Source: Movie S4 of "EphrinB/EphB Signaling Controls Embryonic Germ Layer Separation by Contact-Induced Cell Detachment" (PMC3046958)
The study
The authors take tissue from Xenopus gastrulae, place a test explant on a dissected blastocoel roof (BCR, ectoderm) to rebuild the boundary between the two tissues, film it live, and test what ephrinB ligands, EphB receptors and Rho GTPases do there.

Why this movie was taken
It is one of the loss-of-function recordings; the matching control is control-morpholino mesoderm on wild type BCR. Here the mesoderm explant was injected with a morpholino against ephrinB2 and the BCR is wild type. Red is mCherry in the mesoderm explant; green is membrane GFP (mGFP) in the BCR. Live spinning disc confocal, 40x oil objective, single panel. The file opens with a text card, which is not data; white arrowheads were added by the authors. No clock or scale bar is visible in the frames supplied, and the frame interval for this movie is not stated.

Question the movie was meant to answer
How do ephrinB2-morpholino mesoderm cells and BCR cells behave over time where the two tissues meet?

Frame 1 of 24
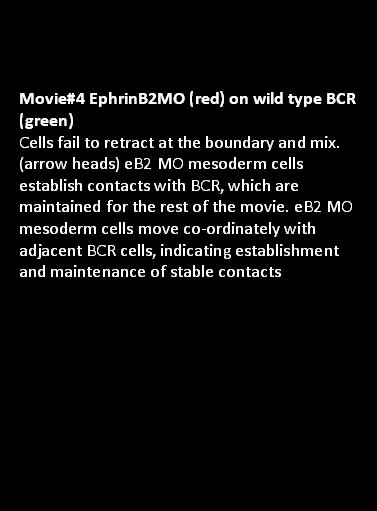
In the Xenopus gastrula, involuted mesoderm crawls over the inner surface of the blastocoel roof (BCR), the ectoderm, yet the two tissues stay separate although their cells touch and both carry cadherins. Earlier work indicates that separation is active: cells adhere across the boundary, repel, pull apart and then re-attach. EphrinB ligands on one cell bind EphB receptors on its neighbour. Receptor clustering and signalling through Rho GTPases are thought to drive actomyosin contraction and break the contact, while ephrins can also signal back into their own cell. Such cycles would still give the mesoderm traction without letting it sink into the roof.

Here the morpholino lowers ephrinB2 only in the mesoderm, marked by mCherry, while the BCR, outlined by membrane GFP, keeps its normal complement. If mesodermal ephrinB2 is needed to trigger repulsion, heterotypic contacts should last and cells should intermingle; if other ephrins suffice, detachments should continue.

No cells are visible yet, so the state of the boundary is unknown. The opening card gives the authors' reading, failed retraction, mixing and coordinated movement through stable contacts, which the coming frames must support. Comparison with control-morpholino mesoderm is needed to attribute any such behaviour to ephrinB2 loss.

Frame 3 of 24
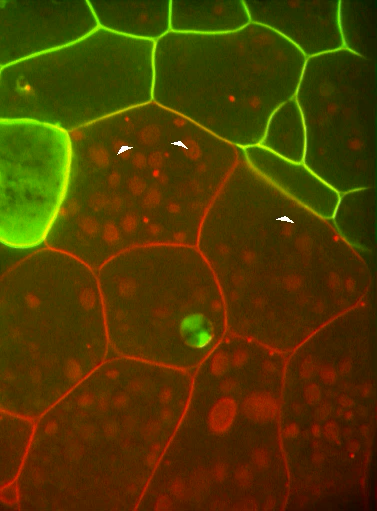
The ephrinB2-depleted mesoderm and the BCR are already joined along most of their border, so adhesion across the boundary has formed. The front mesoderm cell shares long, smooth contacts with the BCR beside the upper arrowheads, without membrane wrinkles or retraction fibres. Its apex fits into the angle where two BCR cells meet, a three-way junction much like those within either tissue. Cadherins probably hold these contacts. The seal is not complete: narrow wedges remain where the two mesoderm cells meet the narrow BCR cell, and where the second mesoderm cell's far shoulder meets two BCR cells.

A strongly mGFP-expressing BCR cell juts into the mesoderm, bordered by it along its flank, while much of its base faces a yolk-free region. That could be early mixing or simply an uneven starting edge. The round mGFP-positive body within a mesoderm cell outline may be a BCR fragment, engulfed or lying above or below; it is too small to count as an intermingled cell.

Close contact alone does not show failed repulsion, because normal boundary cells also touch between retractions. The test is whether these contacts, near the authors' arrowheads, persist.

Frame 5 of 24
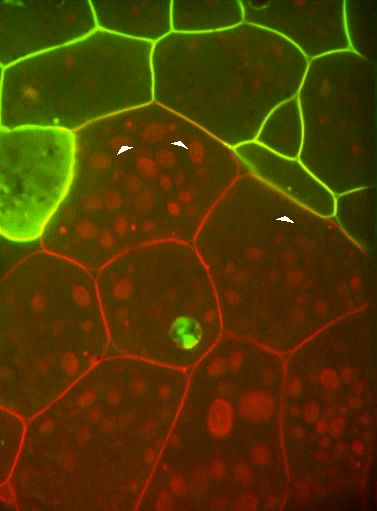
The mesoderm and BCR remodel their shared border while most of it stays joined, as expected if repulsion is weak. The front mesoderm cell keeps continuous contacts with the two BCR cells beside the upper arrowheads, and their three-way junction hardly moves.

The corner where the two mesoderm cells meet the narrow BCR cell does the opposite of sealing. The junction between the mesoderm cells moves along the narrow cell, away from that three-way junction, and the front cell's outline bows clear of the narrow cell's mGFP edge. The wedge between them grows and the facing mGFP edge looks smeared. Either the cells have parted locally, or the narrow cell's membrane slopes through the optical plane; this plane alone cannot separate the two. At the second mesoderm cell's far shoulder, the other wedge narrows without yet disappearing.

The strongly mGFP-expressing BCR cell draws its base in and tapers, yet the mesoderm follows its flank. Probably cortical tension reshapes the cells while cadherin adhesion holds most of the border. Neither tissue has invaded the other, and without a known frame interval a slower detachment cycle remains possible.

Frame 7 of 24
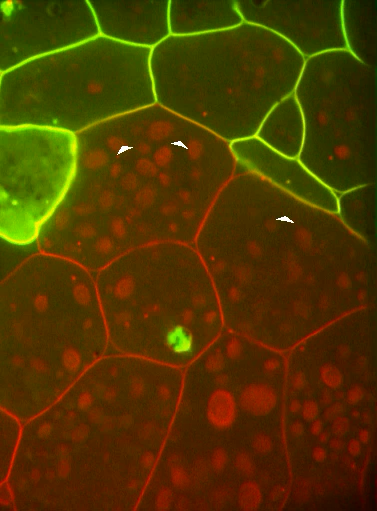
The front ephrinB2-depleted mesoderm cell now zips onto the narrow BCR cell, so heterotypic adhesion is still spreading. From the BCR three-way junction downward, its outline and the narrow cell's mGFP edge merge into one sharp contact where they ran apart before. The rest of the wedge stays, facing a smeared mGFP edge that fits a sloping membrane. The other wedge, at the second mesoderm cell's far shoulder, almost closes. The contacts at all three arrowheads hold.

The strongly mGFP-expressing BCR cell pushes its base out again. It swells into a rounded lobe with smooth, granule-poor cytoplasm, set off by a notch in its flank that is distinct only at the end of the interval. This resembles a bleb or blunt protrusion, probably cytoplasm pushed past a locally contracted cortex. The front mesoderm cell fits into the notch without detaching. The region the lobe faces lacks yolk and is only slightly dimmer than mesoderm cytoplasm; it could be open space or another cell, so the lobe is not yet evidence of mixing.

The mGFP-positive body becomes smaller and irregular within the same mesoderm outline. Breakdown of an engulfed fragment or a change in focal plane could explain this.

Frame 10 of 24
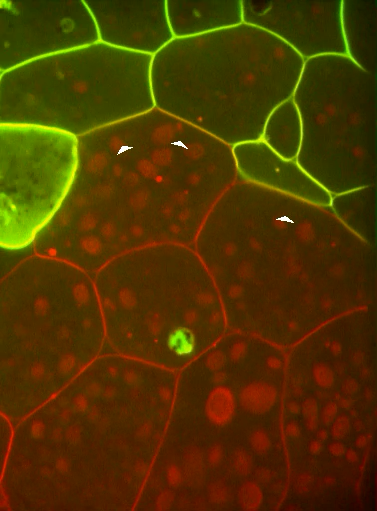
The boundary cells keep tightening their contacts, so any repulsive signalling left after ephrinB2 depletion is not breaking them. The front mesoderm cell stays sealed to the BCR at both upper arrowheads and extends its sharp contact with the narrow BCR cell. That cell's pointed, smeared tip becomes a blunt end, and the wedge beneath shrinks. Either the narrow cell has filled the corner or its sloping membrane has stood up. At its other end, its short edge with the next BCR cell loses about a third of its length, probably by junctional actomyosin contraction. If that edge collapses, the mesoderm could gain a new BCR neighbour, but no exchange has happened yet. A small gap reappears there at the second mesoderm cell's shoulder.

The strongly mGFP-expressing BCR cell completes a cycle. Its lobe shortens as the notch flattens, then swells out abruptly at the end. The whole border shifts the same way then, but by much less, so drift explains only part. The mesoderm follows its flank without a visible gap.

The mGFP-positive body is rounder again but stays smaller than at the start.

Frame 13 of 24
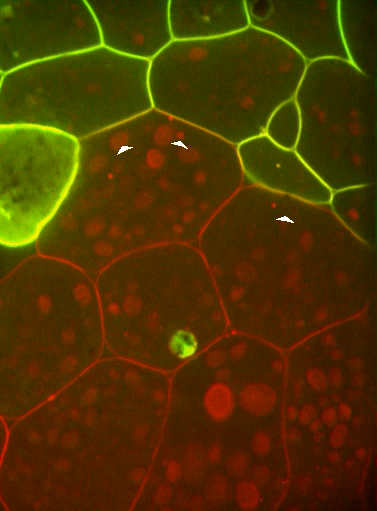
The heterotypic contacts hold as the cells beside them reshape. The front ephrinB2-depleted mesoderm cell's contact with the larger BCR cell above lengthens late in the interval and stays sealed. Its contact with the narrow BCR cell also holds, and that cell gains roughly a sixth in cross-section. Stable cadherin adhesion probably lets both tissues change together, with no retraction visible.

The wedge where the two mesoderm cells meet the narrow BCR cell persists at much the same size, with the mGFP edge blurred beside it. A dark pit appears in the second cell's contact, then fades. The gap at that cell's far shoulder nearly closes, then opens again. These could be small tension-induced spaces or tilted membrane, but none spreads into a detachment.

Within the BCR, the small cell behind the narrow one loses more than a quarter of its cross-section while neighbours close around it, either constricting or slipping out of the optical plane. The short edge between the narrow cell and the next BCR cell remains short, so a neighbour exchange is possible but has not occurred.

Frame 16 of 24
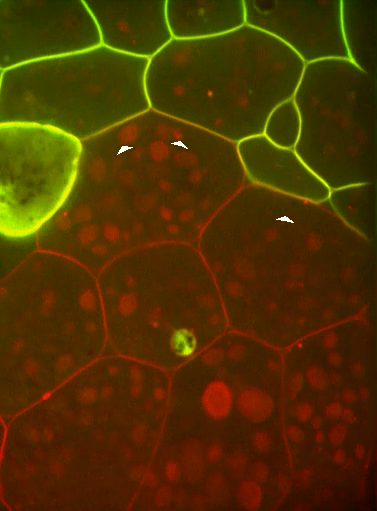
The strongly mGFP-expressing BCR cell pulls its basal lobe back while its flank stays attached to the front ephrinB2-depleted mesoderm cell. The lobe shortens progressively and the notch flattens into a smooth convex outline, as a bleb would if cortical actomyosin reassembled and contracted. Relaxing tension or a slight tilt through the optical plane could look similar. The mesoderm edge running to its base lengthens and keeps touching it, so the retraction reshapes the BCR cell without breaking heterotypic adhesion. It also argues against this lobe having been a lasting invasion of the mesoderm.

The border loosens at one place. At the second mesoderm cell's far shoulder, its edge peels away from the corner of two BCR cells and a long, thin wedge opens. This is the nearest thing to a retraction so far, but it stays at that corner. A small opening also appears where only BCR cells meet, so it need not be repulsion. Contacts at all three arrowheads persist, and the wedge beside the front cell shrinks as the narrow cell's edge sharpens.

The small BCR cell now holds its cross-section, so its earlier shrinkage has paused.

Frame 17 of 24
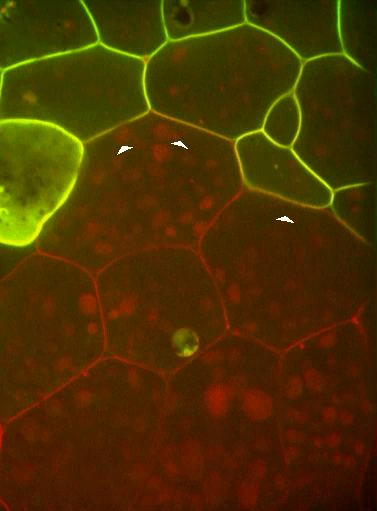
The strongly mGFP-expressing BCR cell's basal lobe reaches out again, and the notch reappears on the flank facing the front ephrinB2-depleted mesoderm cell. Renewed cortical contraction at the notch, driving cytoplasm into a weaker basal cortex, would explain both, as in repeated blebbing. However, many structures change together in this single step: mesoderm membranes and large yolk platelets lose sharpness, the mGFP-positive body dims by about two fifths, and the narrow BCR cell's cross-section jumps by about a quarter. A shift in optical plane explains that set best, so this regrowth is weak evidence for a cycle by itself.

Adhesion does not depend on that reading. The mesoderm edge running to the lobe shortens as it advances, the front cell still follows the flank into the notch, and contacts at all three arrowheads persist. The wedge at the second mesoderm cell's far shoulder becomes smaller, though this too could reflect the new plane.

A small mCherry-channel triangle appears at a three-cell junction within the BCR. It could be a mesodermal process or out-of-plane material, and alone is not evidence of mixing.

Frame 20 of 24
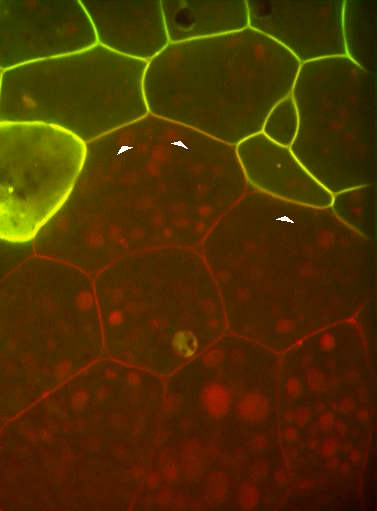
The strongly mGFP-expressing BCR cell starts to draw its basal lobe in again. The lobe stays rounded and sharply notched through most of the interval, then shortens slightly as the notch flattens. The mesoderm edge running to its base lengthens to match, the same coupling as in the earlier retraction. This fits repeated local weakening and recovery of the actomyosin cortex, although the step is small and the changing yolk platelets leave room for a focal shift.

The front ephrinB2-depleted mesoderm cell follows this flank and keeps its contacts with the BCR at both upper arrowheads, as does its neighbour at the third. The junction between these two mesoderm cells shifts slightly with the corner of the narrow BCR cell, so adhesion still transmits movement across the border instead of giving way.

The mCherry-channel triangle within the BCR shrinks to a faint trace, so it is withdrawing or leaving the optical plane and does not support lasting mixing. No cell has visibly changed sides.

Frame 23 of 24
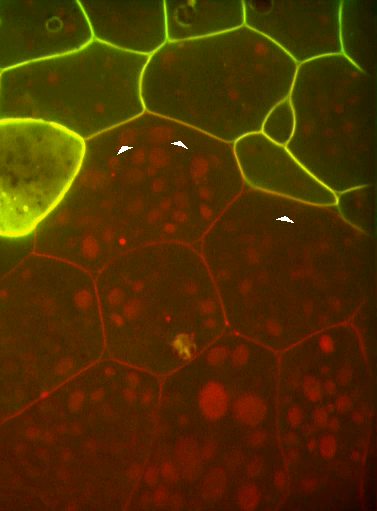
The ephrinB2-depleted mesoderm stays bound to the BCR through another shape change, so weak repulsion with intact adhesion remains the best reading. The strongly mGFP-expressing BCR cell continues withdrawing its lobe. Its base shortens a little further, the notch shallows, and the mesoderm edge attached there lengthens again. Cortical recovery after blebbing is still a probable cause, not a demonstrated one.

The narrow BCR cell stretches slightly along the border. Its contact with the second mesoderm cell lengthens with it and holds along its length, but both ends are imperfectly sealed: a small wedge remains where the two mesoderm cells meet, and the gap at the second cell's far shoulder opens a little. The contacts near the other arrowheads hold. The small BCR cell behind it loses about a sixth of its cross-section, so its pause was temporary; constriction or slipping out of plane both fit.

Both tissues shift together slightly, though drift may contribute. Across the movie, persistent contacts and coordinated reshaping are clear, whereas extensive mixing is not: no cell visibly crosses. Linking this to ephrinB2 requires comparison with control-morpholino mesoderm.

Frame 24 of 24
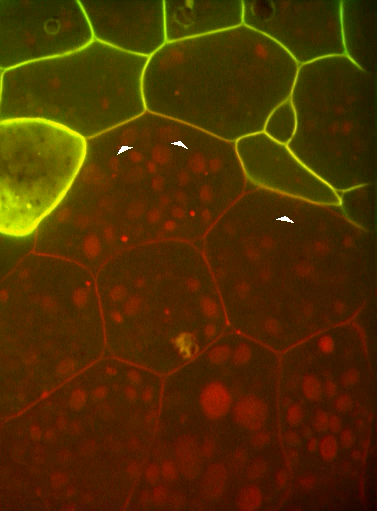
The ephrinB2-depleted mesoderm and the BCR end the movie still joined. The boundary shifts slightly as a unit, along with cells deep in both tissues, so drift could account for much of this last movement. The contacts at all three arrowheads hold.

The weak spots are the two ends of the narrow BCR cell's contact with the second mesoderm cell. Where the two mesoderm cells meet it, the small wedge becomes clearer, between the mesoderm outlines and a blurred mGFP edge. At the second cell's far shoulder, a thin gap also remains. Three pulling cortices could open such gaps, or a tilted membrane could mimic them. A small opening is also visible at a corner shared only by BCR cells, so such gaps are not special to the tissue boundary, and neither spreads along the border as a retraction would.

The strongly mGFP-expressing BCR cell's lobe and the small BCR cell barely change. Overall, the movie supports durable adhesion without a cell-wide detachment, but shows no cell crossing. Long-term mixing and the specific role of ephrinB2 need other evidence, including the control.

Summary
At this boundary, ephrins and Ephs normally drive cycles of attachment and detachment through Rho GTPases, opposing cadherin adhesion; ephrinB2 is enriched in mesoderm and EphB2-4 in ectoderm (PMC4172438). Here ephrinB2 was lowered only in the mesoderm. Times are frame numbers because the interval is unknown.

By frame 3 the tissues were joined along most of their border, and the contacts at all three arrowheads lasted to frame 24. The front mesoderm cell and the narrow BCR cell were first separated by a wedge, which grew by frame 5. The front cell then zipped onto the narrow cell (6-17), lengthening that contact, and the wedge shrank to a small remnant. A second wedge, at the second mesoderm cell's far shoulder, narrowed (3-7), opened most at 14-16 and partly closed (17). Neither spread. The narrow cell's cross-section grew by roughly a quarter while the small BCR cell behind it halved. The strongly mGFP-expressing BCR cell's lobe repeatedly extended (6, 10, 17) and withdrew (5, 9, 16, 24) while the mesoderm followed its flank. Probably adhesion outlasted any remaining repulsion. No cell visibly changed sides. The optical plane appears to step between 16 and 17, so changes there are uncertain.

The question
EphrinB2-depleted mesoderm cells and BCR cells formed lasting, smooth contacts and changed shape together. Small gaps opened and closed at cell corners, as they also did at corners within the BCR, but no cell-wide retraction occurred. In the control-morpholino movie, by contrast, a cleft spans several BCR cells and a mesoderm cell slides along the border, although that movie also ends in close apposition. Coordinated movement is supported, although stage drift may contribute. Mixing is not: the interlocking edge was present at the start and no cell crossed. The movie therefore answers the question partly. One optical plane and an unknown interval could hide brief detachments. One field per condition cannot establish ephrinB2's role; replicates and a rescue with morpholino-resistant ephrinB2 are needed.

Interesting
The mGFP-positive body within a mesoderm cell outline loses about three quarters of its mGFP signal (8-24), while BCR membranes lose about a tenth. An engulfed BCR fragment may be acidifying, since lysosomal acid quenches GFP (PMC6961211); part of the loss comes with the focal step. Its rising mCherry-channel signal is not specific, because the strongly mGFP-expressing BCR cell's signal there nearly doubles too, perhaps by GFP photoconversion (known elsewhere, PMC4493561). Confidence is low. Z-stacks, a lysosomal dye and blocking acidification would test this.

The strongly mGFP-expressing BCR cell's lobe tends to extend in one frame and withdraw over several, as blebs do. It faces a yolk-free region that may be open space or another cell, while its mesoderm-facing flank stays attached. Adhesion might stabilise the cortex there. Confidence is moderate for the cycling, since the extensions at 10 and 17 coincide with a tissue shift and a focal step, and low for the cause. Actin and myosin reporters, with blebbistatin, would help.

The small BCR cell loses about half its cross-section, mostly between frames 8 and 13, while the narrow cell enlarges. It may be constricting, leaving the layer or slipping out of plane. Confidence is moderate for the shrinkage and low for its cause. Three-dimensional volume tracking with a myosin reporter would separate these.

